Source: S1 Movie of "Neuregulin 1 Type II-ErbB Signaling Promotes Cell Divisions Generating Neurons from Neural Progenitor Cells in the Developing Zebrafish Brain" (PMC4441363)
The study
The authors image the optic tectum (midbrain) of living zebrafish embryos to follow how neurons are generated from neural progenitor cells (NPCs), and test the part played by Neuregulin 1-ErbB signalling.

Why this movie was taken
It is part of the basic description of NPC behaviour, with no inhibitor or morpholino mentioned. TgBAC(neurod:EGFP) embryos were injected at an early stage with three plasmids (-8.4neurog1:Gal4VP16, UAS:membGFP, UAS:H2A-RFP), so that scattered NPCs carry green membranes and red nuclei (histone H2A). EGFP from neurod, also green, reports differentiating neurons. Single confocal time-lapse panel, 27 frames; the text gives imaging of these embryos as 30 to 45 hours post fertilization, but no clock or scale bar is visible in the frames seen and the exact interval for this movie is not stated. Numbers, with or without letters, and arrowheads mark cells the authors tracked; the asterisk is also their annotation. Tissue layers are not labelled in the frames seen.

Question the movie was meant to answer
What do individual labelled NPCs do over time, where in the tectum do they do it, and what becomes of them?

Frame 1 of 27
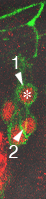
The developing optic tectum is a neuroepithelium in which progenitors (NPCs) must balance making more progenitors against making neurons. In vertebrate neuroepithelia generally, an NPC spans the tissue from the ventricular (apical) to the pial (basal) surface, its nucleus shuttles along that axis with the cell cycle, and it usually divides at the ventricle. Some progenitors instead divide away from it, and newborn neurons generally move basally and extend processes. Here scattered cells carry membrane GFP and H2A-RFP, so cell outlines and chromatin can both be followed to ask where each NPC divides and what its daughters become. Because neurod:EGFP shares the GFP channel, brighter signal alone cannot separate differentiation from stronger membrane label.

At the start, cell 1 is rounded, with a complete membrane outline around a single nucleus, and faint membrane signal extends from it on both sides, perhaps as thin processes. The rounding could mean it is in or near mitosis, and the authors use the same asterisk for mitosis in a companion movie, but here it hides the chromatin. Cell 2 sits in a tight group of oval, interphase-like nuclei, with strong membrane signal where neighbours meet. Farther off, at the tissue edge, lies an intensely labelled structure with long branching processes, probably part of a neuron. Its swelling is only about half as wide as a nucleus and holds no H2A-RFP, so it may be a branch point rather than a cell body. Similar processes lie at the pial side in the companion movie, opposite the apical zone, so this side is probably basal.

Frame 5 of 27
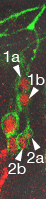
Both tracked progenitors divide in this interval, and cell 1 goes first, which supports reading its rounding as preparation for mitosis. Before or as it divides, it shifts about one nuclear diameter away from the process-bearing neuron; neighbours shift the same way by roughly half as much, so only part of this is its own movement. By frame 2 it holds two separate, narrow chromatin masses side by side, across the long axis of the column, still with little membrane between them, as expected late in mitosis. A strong membrane partition lies between the sisters by frame 3, so cytokinesis has probably finished. The sister nuclei do not stay level. 1a moves off toward the neuron at once, while 1b holds until frame 4 and then follows, leaving them stacked and cell 2's group behind. Both still lie along faint membrane strands, so they may be travelling within radial processes, probably toward the pial side.

Cell 2 rounds in frame 3, shifts away from the neuron by frame 4, and by frame 5 is marked as 2a and 2b, with 2a's nucleus small and dim, perhaps partly out of the focal plane. It divides about two nuclear diameters farther from the neuron than cell 1 did, so cell 1's division is probably non-ventricular; the ventricle itself cannot be made out in these frames. Neither pair's fate is yet evident.

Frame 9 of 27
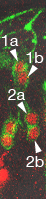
Both daughter pairs move toward the process-bearing neuron after division, and neither sister is left at the division site. 1a and 1b cover most of their distance by frame 7, then nearly stall, packed within what looks like a common membrane outline. In frames 6 to 8 that outline tapers behind them into a strand reaching toward pair 2, probably a trailing radial process still linking them to the side they left. 2a and 2b realign along the same axis, 2a leading, and separate from their neighbours. 2a's nucleus is full-sized from frame 6, so its earlier dimness was probably focal.

An unmarked neighbour shifts away from the neuron by more than a nuclear diameter and rounds in frame 6, and two nuclei lie there afterwards. It may have divided, although a second nucleus was already present. Like cell 2's behaviour, this resembles the directed apical movement that nuclei make before mitosis in the zebrafish retina (PMC2791877), but it rounds at about the level where cell 2 divided, and nothing shows that either cell reaches the ventricle. Moving basally does not yet show fate, since cycling progenitors' nuclei do so too.

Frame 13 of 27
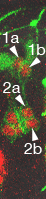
Both daughter pairs stay in interphase, and migration gives way to settling: no tracked nucleus condenses or divides. Allowing for a small drift shared with the neuron, 1a holds its level while 1b closes up beside it. Pair 2 and its unmarked neighbours creep the same way, and 2b slides up obliquely against 2a. By frame 13 they form one cluster with dense membrane between nuclei, probably through sideways packing, so they remain well short of pair 1's level. A third nucleus seems to appear among the neighbours, but focus could explain it as well as division.

A thin strand still joins the levels of the two pairs. I earlier assigned it to pair 1, but it meets 2a and could equally be 2a's leading process.

GFP begins to overlap 1a's nucleus, rising several-fold from frame 9 to frames 11 and 12, while 1b gains much less. In frame 11 it is stronger over 1a's nucleus than on either side of it, so it may mark the start of neurod expression in 1a, although membrane pressed between the sisters could also supply it. Diffuse GFP strengthens in bodies beside pair 1 and toward the neuron too, probably neurod-expressing neighbours. The fates of 1a and 1b remain open.

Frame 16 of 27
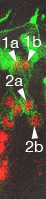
The daughters of cell 2 now behave differently. Both first continue toward the neuron, but between frames 15 and 16 2b drops back, farther than 2a or the small drift shared with the neuron can explain. The cluster opens, while membrane still bridges the sisters. My earlier reading of settling was therefore premature for pair 2. 2b may be starting an interkinetic return to the ventricle before another division, although its chromatin is not condensed. Displacement by crowding is an alternative, since two of the three unmarked neighbours keep moving toward the neuron. The third neighbour nucleus is now clearly separate, but its origin remains unsettled.

Pair 1 stays together: 1b moves up and 1a slips back, leaving the sisters level. GFP strengthens markedly around them, especially in cell bodies beside and beyond 1b, perhaps from neurod-driven differentiation in this layer. Some overlaps their nuclei, but overlying neighbours could contribute, so neuronal fate is plausible, not shown.

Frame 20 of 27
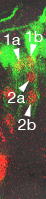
Pair 2 now makes a directed basal migration, so 2b's earlier drop was probably a transient lag rather than a return to the ventricle to divide. 2a pulls ahead by frame 17 and 2b follows from frame 18; each covers about two nuclear diameters by frame 20. 2a ends just beneath 1b, with 2b a short step behind. Both travel well beyond two unmarked neighbours at their side, which advance little, so tissue drift or bulk crowding cannot account for it. The sisters keep their order and stay connected by membrane, and membrane trails behind 2b in frames 19 and 20. Probably both nuclei translocate along radial processes. The third neighbour vanishes by frame 17, most simply by leaving the focal plane.

A dark line becomes clear across the deep side of the tissue from frame 18, probably the ventricular surface. In the companion movie an apically dividing NPC rests near a similar dark band. Pair 2 is moving directly away from it, which supports reading this run as basal.

1a and 1b hold their level but separate slightly. GFP increasingly overlaps their nuclei, clearest in 1a, while pair 2's nuclei mostly lack it. Soluble neurod:EGFP can fill nuclei, so pair 1 may be differentiating first, although bright adjoining cells could still contribute.

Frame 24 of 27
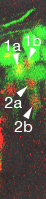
Cell 1a now looks the most advanced of the four daughters towards becoming a neuron. Its nucleus becomes increasingly filled with GFP, and a diffuse, rounded cell body becomes recognisable around it. By frame 24 the signal is stronger over 1a's nucleus than beside or below it. A membrane tag would mainly outline the cell and spill-over should not peak there, so this filling favours neurod:EGFP and strengthens the case for differentiation, though overlying cells could still add signal. Sister 1b's nucleus fluctuates and stays dimmer in GFP than its surroundings, so the sisters may differ in timing; different fates are not shown.

Beside 1b and 2a, an unmarked cell brightens steadily into a solid GFP body without evident H2A-RFP, probably a neighbour switching on neurod in place.

Pair 2's basal run stops for now. Allowing for drift, both sisters roughly hold their levels just beneath pair 1. GFP overlap rises over 2a in frame 22 and stays above its frame 20 level. 2b lengthens along the radial axis, gains modest GFP overlap by frame 24 and keeps a trailing process. No tracked nucleus condenses or divides. A separate strand below pair 1 fades, possibly through process withdrawal or loss of focus.

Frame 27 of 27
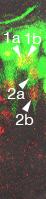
The daughters converge on the neurod-bright layer, most simply explained by staggered differentiation of both sister pairs. 1a moves up level with 1b until the two lie side by side, and 1b gains GFP across its nucleus, weakening the hint that these sisters differ. 2a resumes its basal movement and lies just below 1b by frame 26, exceeding the small drift shared with the bright process above, and its nuclear overlap rises too. 2b drops briefly in frame 25, then follows, still connected to 2a by membrane and tapering into a trailing process. Its nucleus stays mostly H2A-RFP-dominated, so frame 24's overlap was not the start of a steady rise.

An unmarked neighbour on pair 1's other side gains GFP overlap several-fold while moving up little more than the drift. The strand beneath it is visible again, arguing against withdrawal.

No tracked daughter has visibly divided again. Two probably neurogenic divisions fit best. However, GFP over 1b and 2a is no stronger than over the bright tissue around them, so entering that layer could account for it; 1a, already GFP-filled, remains the firmest case, and 2b's fate remains open.

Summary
In the embryonic tectum, progenitors divide and their progeny move basally, where neurons differentiate. Here two labelled NPCs divided once each, and all four daughters moved toward the side holding bright, branching, probably neuronal processes, very probably the basal side. Times are in frames because the interval is not stated.

Cell 1 rounded, shifted slightly away from that side and had divided by frame 2; cell 2 rounded in frame 3 and had divided by frame 5, about two nuclear diameters deeper. 1a and 1b moved early and nearly stalled by frame 7. 2a and 2b crept basally to frame 16, where 2b dropped back, then both ran basally through frame 20, joined by membrane, probably along radial processes. GFP began to overlap 1a's nucleus in frames 10 to 12, strengthened from frame 19 and filled it by frame 24, probably through neurod:EGFP. Overlap rose later in 1b and 2a, most clearly by frames 26 and 27. 2b stayed mostly H2A-RFP-dominated. No daughter visibly divided again, so staggered differentiation of both pairs fits best.

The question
Partly answered. Frames 1 to 5 show clearly that each NPC rounds and divides into two, and frames 5 to 27 that all daughters move basally without visible redivision. Where they divide is less secure. A dark line across the deep tissue from frame 18, probably the ventricular surface, lies roughly four to five nuclear diameters beyond cell 1's division level and one and a half to three beyond cell 2's. In the companion movie, by contrast, an NPC divides at the apical surface, near a similar band. Cell 1's division is therefore probably non-ventricular, cell 2's less certainly, since the line is not visible when they divide. Fate is probable rather than proven. GFP peaks over 1a's own nucleus, supporting neuronal differentiation; over 1b and 2a it does not exceed the bright surroundings, so their case is weaker, and 2b is unresolved. Elsewhere in the zebrafish embryo, most non-apical progenitors followed live produced two neurons (PMC5356445), which would fit. Membrane GFP and neurod:EGFP share a channel, and two tracked cells cannot show how common this behaviour is.

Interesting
1. Sisters stay close after division, pair 2 with membrane between them through its basal run (frames 16 to 27). They may share adhesion, inherited processes or a common radial route. Proximity is clear; physical linkage is uncertain. Sparse two-colour membrane labelling with N-cadherin or midbody imaging, then ablation of one sister, would test this.

2. Pair 1 migrates fast right after division, whereas pair 2 creeps for some ten frames and then covers about as much again in four. Birth position, differentiation state or crowding could set the timing. The difference is clear in these two pairs, its cause unknown. Tracking many pairs with a ventricular marker and a far-red neurod reporter, and perturbing microtubules or actomyosin in single cells, would separate these.

3. GFP overlap rises first in 1a, later in 1b and 2a, least in 2b. Entry into the basal layer may promote neurod expression, or cells may follow a clock started at division. I am moderately sure of the order, unsure of the cause. A nuclear neurod reporter in single-cell stacks, with basal migration blocked, would distinguish them.

